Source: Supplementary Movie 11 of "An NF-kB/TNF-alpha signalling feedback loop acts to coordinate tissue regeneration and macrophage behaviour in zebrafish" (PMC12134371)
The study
The authors cut the tailfin of living, anaesthetised zebrafish larvae behind the notochord, film macrophages for about 4 h, and test what NF-kB, TNF-alpha and the TNF receptors do in their response.

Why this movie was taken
It belongs to a set comparing wild-type, heterozygous and mutant larvae for tnfrsf1a (TNF receptor 1A; allele sa8496, a splice-site mutation). The supplementary list gives this one as a heterozygote with the injury at the bottom; the main text numbers its movies differently, so the genotype is not fully certain. Macrophages are magenta (elsewhere in the paper labelled with fms:gal4; UAS:NfsB-mCherry). One panel, a 3D view in Imaris tracking software with a grid and a small overview inset at lower left. Coloured lines are computed cell tracks, coloured by time (bar at lower right), and are not tissue. The printed clock runs from 0:00:00 to about 4:06:36. Grid spacing is not given.

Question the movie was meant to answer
How do macrophages move in the injured tailfin of a larva of this genotype, in speed and in directness of path?

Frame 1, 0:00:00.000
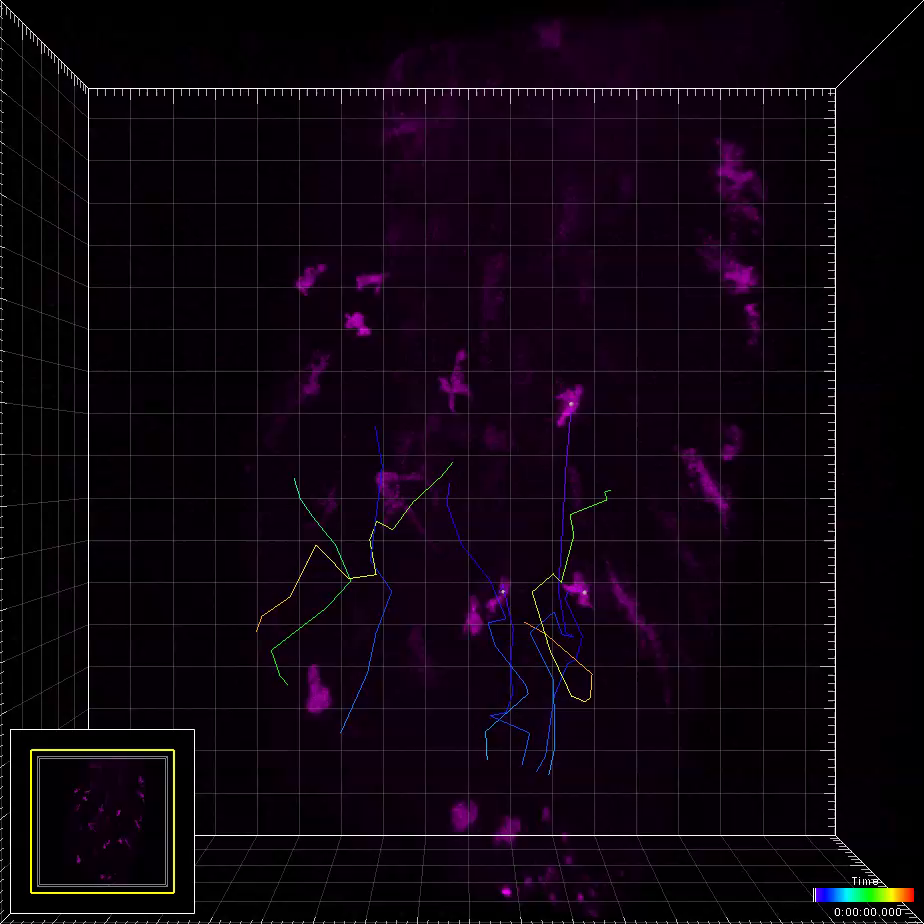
Macrophages in this larval tailfin are facing a recent cut at its distal end, where they will clear debris and help set inflammation and repair. In other zebrafish wounds, damage signals such as hydrogen peroxide and chemokines draw local macrophages first, then others from the caudal blood-forming region (PMC7604347). TNF-alpha, made partly by macrophages, can signal through TNF receptor 1 to NF-kB. In one study, tnfr1 knockdown spared recruitment at 3 h but lowered macrophage numbers at the wound from 6 h (PMC5596562). A tnfrsf1a heterozygote should keep one working copy, so any effect of reduced dosage on speed or directness may be subtle here.

At clock zero the population is still dispersed. Most labelled cells lie well proximal to the wound or along one side of the tail, several branched or elongated, as expected of macrophages probing or crawling through tissue. Faint tissue signal outlines a ragged, oblique stump edge; a few rounder cells already sit one to two grid squares inside it, with small bright particles beyond them in the stump tip that may be cell fragments. Some faint, stretched cells could be pigment cells, since fms is also active in xanthophores.

The tracks preview later movement: early paths run mostly toward the wound, whereas later ones turn sideways or double back. Only three cells carry tracking spots now, so the tracks sample part of the population, and no movement can yet be seen.

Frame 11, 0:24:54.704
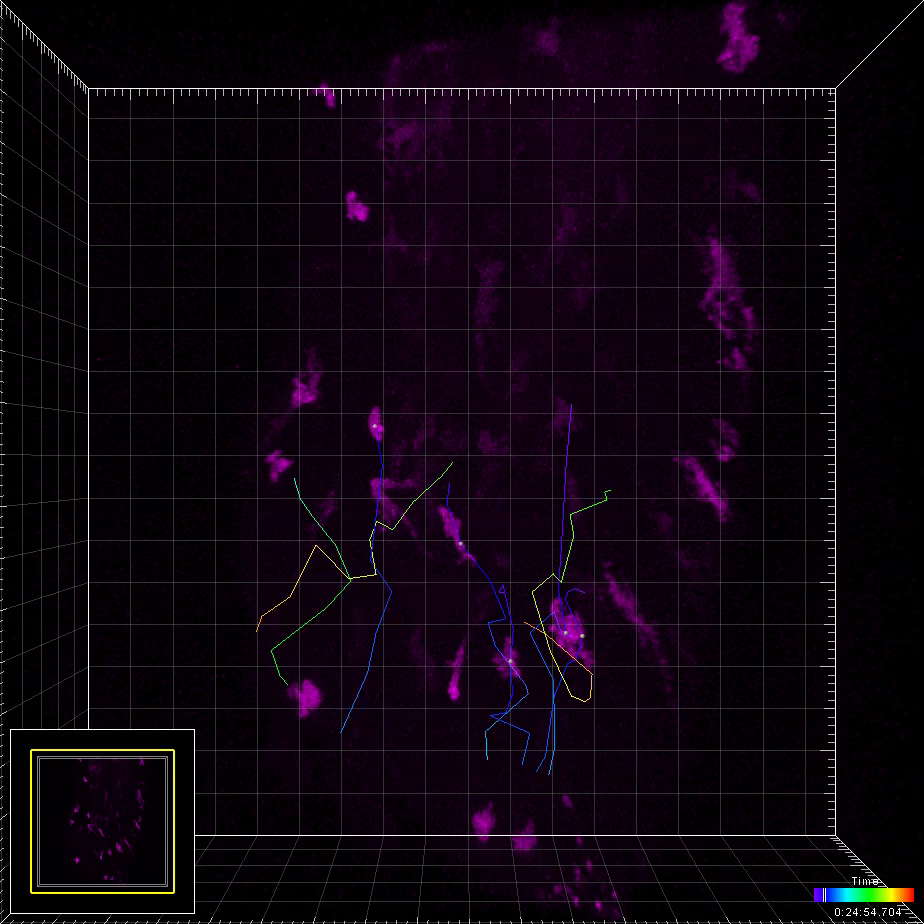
Macrophages are now migrating toward the cut, as expected of recruitment up a gradient of damage signals, though the attractant itself is not visible. The branched midline cell drew in its arms, elongated along the tail axis and crawled distally, consistent with actin-driven polarisation. Movement is uneven: one tracked macrophage covered roughly four grid squares in the first half of the interval, then slowed on reaching another, and the two advanced together. They may be touching, or merely overlapping at different depths.

Cells along both sides of the tail have also shifted distally, and others have appeared from more proximal tissue, so the supply extends beyond the cut region. The rounded cells nearest the wound barely moved, perhaps because they are already at the debris. Several faint, stretched cells kept their shape and place, strengthening the pigment-cell reading, although sessile macrophages remain possible.

Five cells now carry spots, and some moved before tracking began, so the tracks undersample this directed phase. One larva cannot show a receptor-dosage effect.

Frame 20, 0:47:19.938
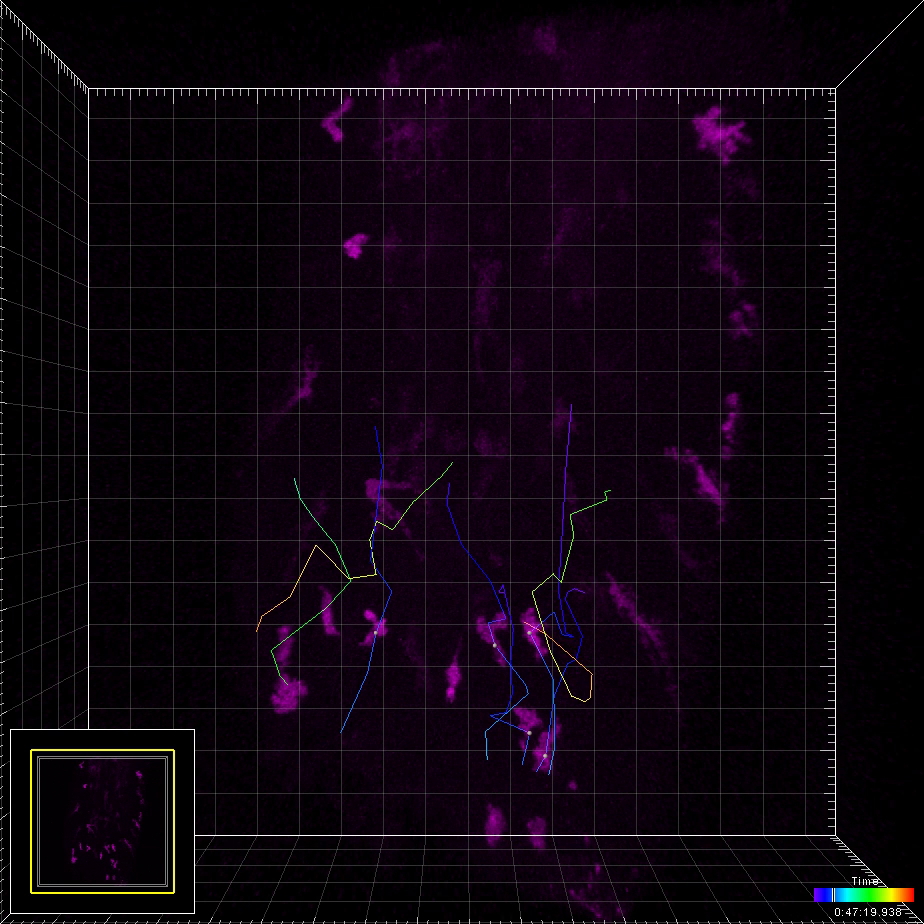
Macrophages are still being recruited toward the cut, but each now seems to read the guidance differently: some crawl straight while others, closer to the wound, pause and turn. The cell that started farthest proximal moved about five grid squares distally along a nearly straight path, then became branched. Another forked, rounded up and turned sideways, covering less net distance. Such alternation suggests that arms compete until one leads, perhaps where the attractant gradient is shallow or matrix blocks the way.

The close pair has separated: one cell advanced about three squares, while its partner shifted sideways. Any contact was therefore transient, and overlap in depth remains possible. The advancing cell now lies beside a third macrophage that had zigzagged distally.

Two untracked cells along one flank also migrated distally, one reaching a rounded macrophage that barely moved; the tracks miss this directed traffic. One left a faint, stretched cell behind in place, supporting two distinct cell populations there.

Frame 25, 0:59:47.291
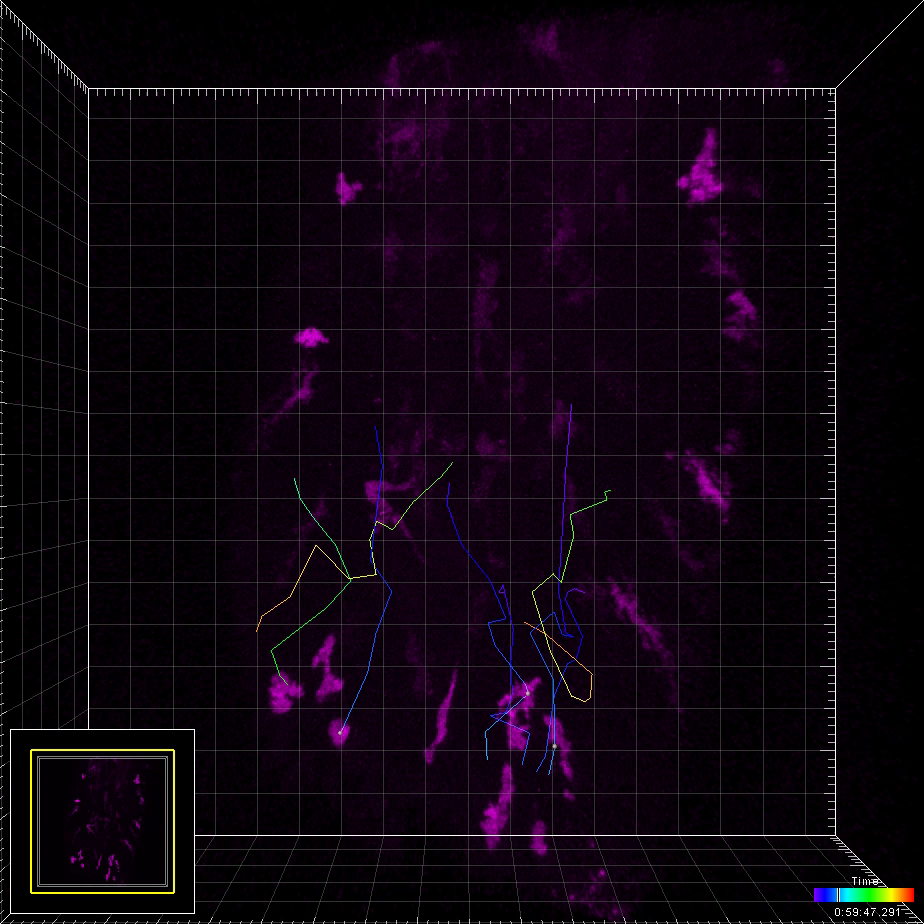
Macrophages are starting to cluster short of the cut, because recruitment from upstream continues while the leading cells slow and stack up. Two proximal macrophages along one flank moved about two grid squares distally in 12 minutes. The large branched cell on the other flank advanced only about one square while pulling in arms.

Near the wound, one tracked macrophage elongated and crawled almost straight distally, nearly three squares, and the middle tracked cell joined other macrophages there. The two leading tracks ended as those cells crowded together. A formerly compact macrophage beyond them now looks stretched toward them, but this may be a newcomer overlapping it, so arrest, contact and further advance cannot be separated.

On the other side, the tracked cell first stretched sideways. Its spot then sits on a rounded cell that could instead be the neighbouring untracked macrophage, so that track's straightness and speed are uncertain. The faint, stretched cells stayed put.

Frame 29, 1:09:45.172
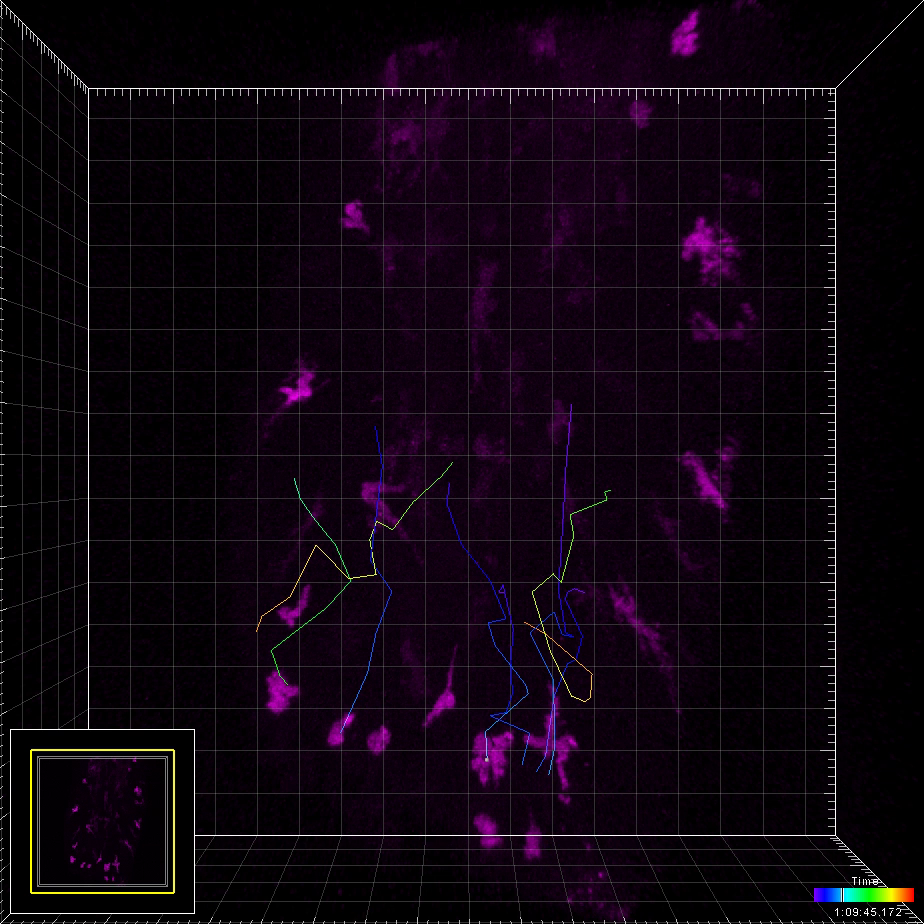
Recruitment is still feeding the fin while macrophages near the cut spend more effort reshaping and repositioning than advancing. The large branched flank cell crawled about two grid squares distally in 10 minutes, and two labelled cells appeared farther proximal, so supply has not run out.

On the opposite flank near the wound, one elongated macrophage profile resolved into two bodies that moved apart, one distally and the other back toward the trunk. Overlapping cells separating seems likeliest, though division cannot be excluded. The reverse movement shows that guidance there is not simply pulling every cell distally.

The middle tracked macrophage spread sideways, then turned distally and became many-lobed; its neighbour's track ended within a forked cell group. Beyond them, the stretched macrophage became compact again with little net advance. Its extension may have retracted, or an overlapping cell may have joined the cluster. With one spot left, the tracks miss most of this activity.

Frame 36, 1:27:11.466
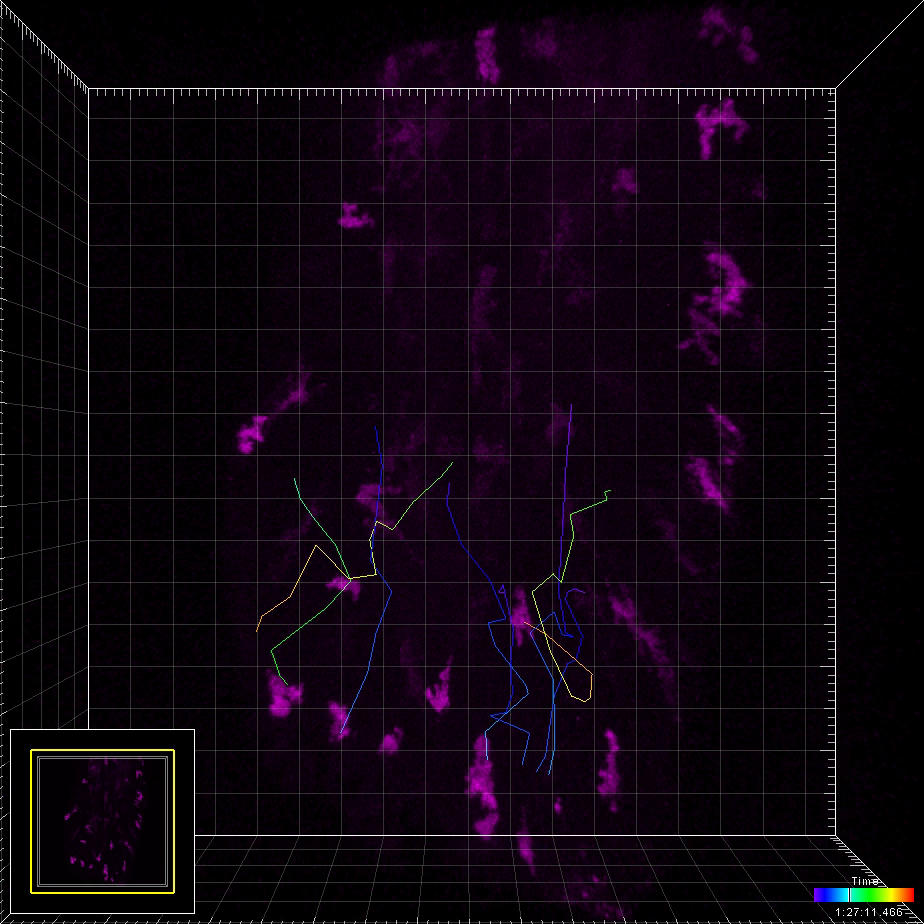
Recruitment and retreat are now running side by side. Proximal macrophages still migrate distally along both flanks, one covering about two grid squares, and new labelled cells have entered behind them. Near the wound, the forked group broke apart: one macrophage drew itself out and crawled roughly three squares back toward the trunk within about 12 minutes, then slowed, while another moved sideways to the flank. That weakens the idea of stable clustering. Reverse migration is known for leukocytes at other zebrafish wounds (PMC7604347); here, fading attractant or local desensitisation is only a guess.

On the opposite flank, the macrophage that had backed away returned to its rounded neighbour, then left again. A cell farther proximal may be the same one after a fast reversal, or a newcomer. The middle tracked macrophage, by contrast, stretched distally until it touched or overlapped the cell beyond it.

No tracking spot remains visible, so these reversals go unmeasured by the tracks.

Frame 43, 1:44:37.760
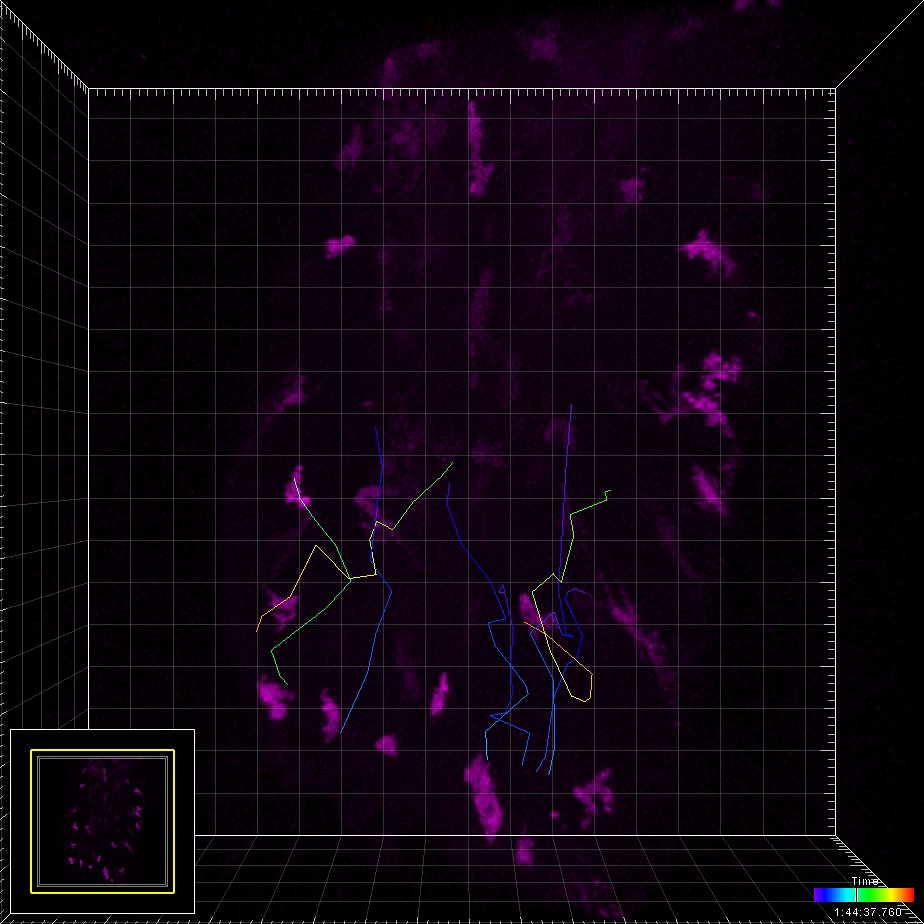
Macrophages are now behaving differently by position: proximal cells still migrate distally, while those near the cut reshape with little net travel. A midline macrophage entered, lingered, then elongated and crawled about 1.5 grid squares in the last five minutes. On one flank, the uppermost macrophage advanced about three squares, though it was hard to follow at one point. The large branched cell moved about two squares and met or overlapped a stalled neighbour.

Near the wound, the cell that retreated toward the trunk has stopped, so its reversal was brief. Another moved about two squares toward the flank, and the distal flank cell spread into arms. The rounded cells stayed put, perhaps handling debris or no longer sensing a useful gradient.

One flank macrophage crawled off a faint, stretched cell, again leaving it behind. Tracking has resumed on this macrophage, and its drawn path turns sharply, so the tracks do sample some turning.

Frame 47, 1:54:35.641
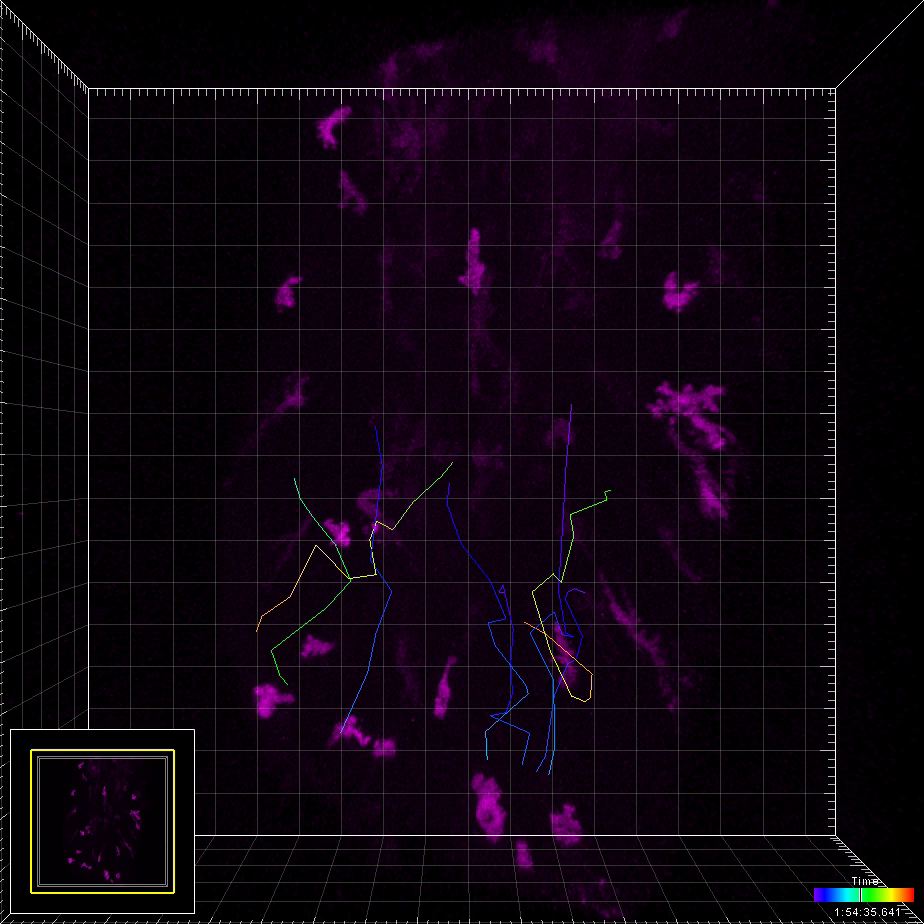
Recruitment continues from the trunk side, while macrophages near the cut mostly sample their surroundings. The midline macrophage crawled about 2.5 grid squares distally, faster in the first half, and shortened as its rear caught up. Cells on both flanks advanced about one to one and a half squares, and another macrophage entered behind them, so supply persists nearly two hours in.

The large branched flank cell spread wide arms beside its neighbour but gained little ground, probably because competing protrusions delay a single leading front.

Closer to the wound, the macrophage that had retreated and stopped has turned round: it stretched along the tail axis and crawled just over a square back toward the cut, so its retreat looks like an excursion and not a departure. One flank macrophage elongated back toward the trunk, then appeared distally, so net displacement hides a reversal, if it is the same cell. The distal branched cell retracted its arms, moved toward the midline and now covers the site of a small bright particle. Uptake is possible, but overlap would look the same.

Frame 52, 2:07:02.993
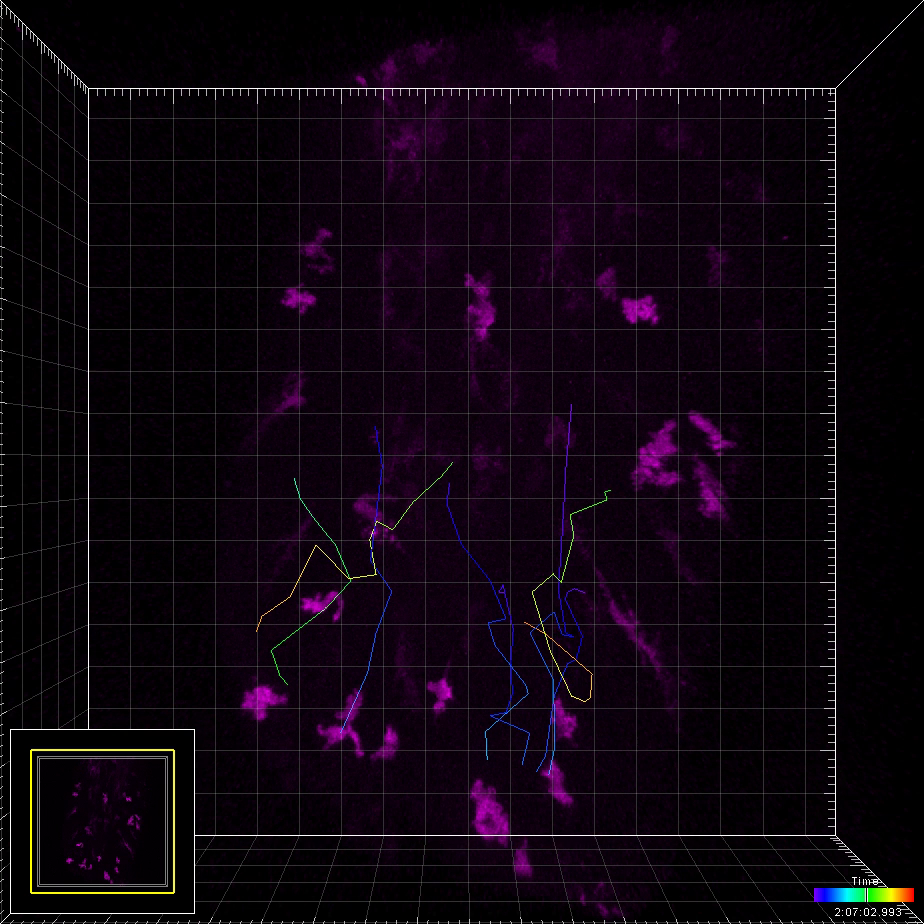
Macrophages still trend toward the cut, but reversals are no longer confined to the wound region. The most proximal bright cell on one flank backed trunkward about a square and then nearly vanished, having left the view or changed depth, while the fainter cell behind the cut-ward front kept advancing. This weakens my division between directed proximal and wandering distal cells.

The large branched flank cell drew in its arms, pulled away from its neighbour and moved distally and inward, probably because one front finally dominated. The neighbour stayed put, so their contact or overlap was temporary.

Near the cut, the macrophage returning from its retreat moved distally about 1.5 squares more, while another crawled back toward it by about one, so a single shared attractant gradient cannot easily explain both. The tracked macrophage moved inward, then turned sharply outward as its path predicts. Another elongated cell probably joined a branched group.

The images renew only about every six minutes, so frames that look static are repeats, not pauses, and fast reversals could be missed between them.

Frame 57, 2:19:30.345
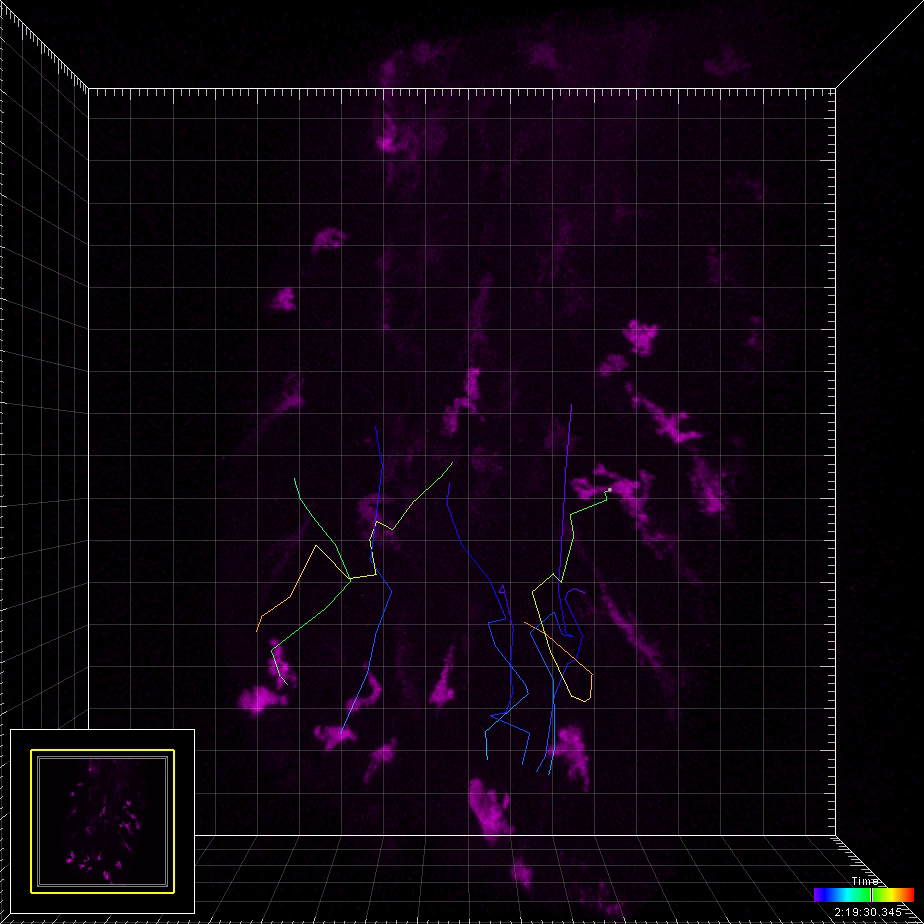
Recruitment continues, but macrophages alternate between crawling and re-branching instead of holding one heading. The midline macrophage crawled about two grid squares distally, pushing a lobe ahead of its body; the faint streak behind it was there before the cell came and is not its trailing rear. The large flank cell moved inward and distally, then spread wide arms again, so the dominant front I inferred earlier was short-lived. A tracking spot appears on it only now, so its earlier approach goes unmeasured.

On the same flank, the fainter cell apparently overtook its brighter neighbour, though they overlapped midway and may have been confused. On the opposite flank, two cells met or overlapped and parted with little net advance.

Near the cut, the tracked macrophage crawled outward along its drawn path for five minutes, then slowed beside the rounded cell. The forked profile split into two bodies, supporting temporary overlap of two cells. Another pair merged into one outline, so contact and overlap remain indistinguishable. A brighter cell has appeared in proximal tissue, consistent with continuing supply.

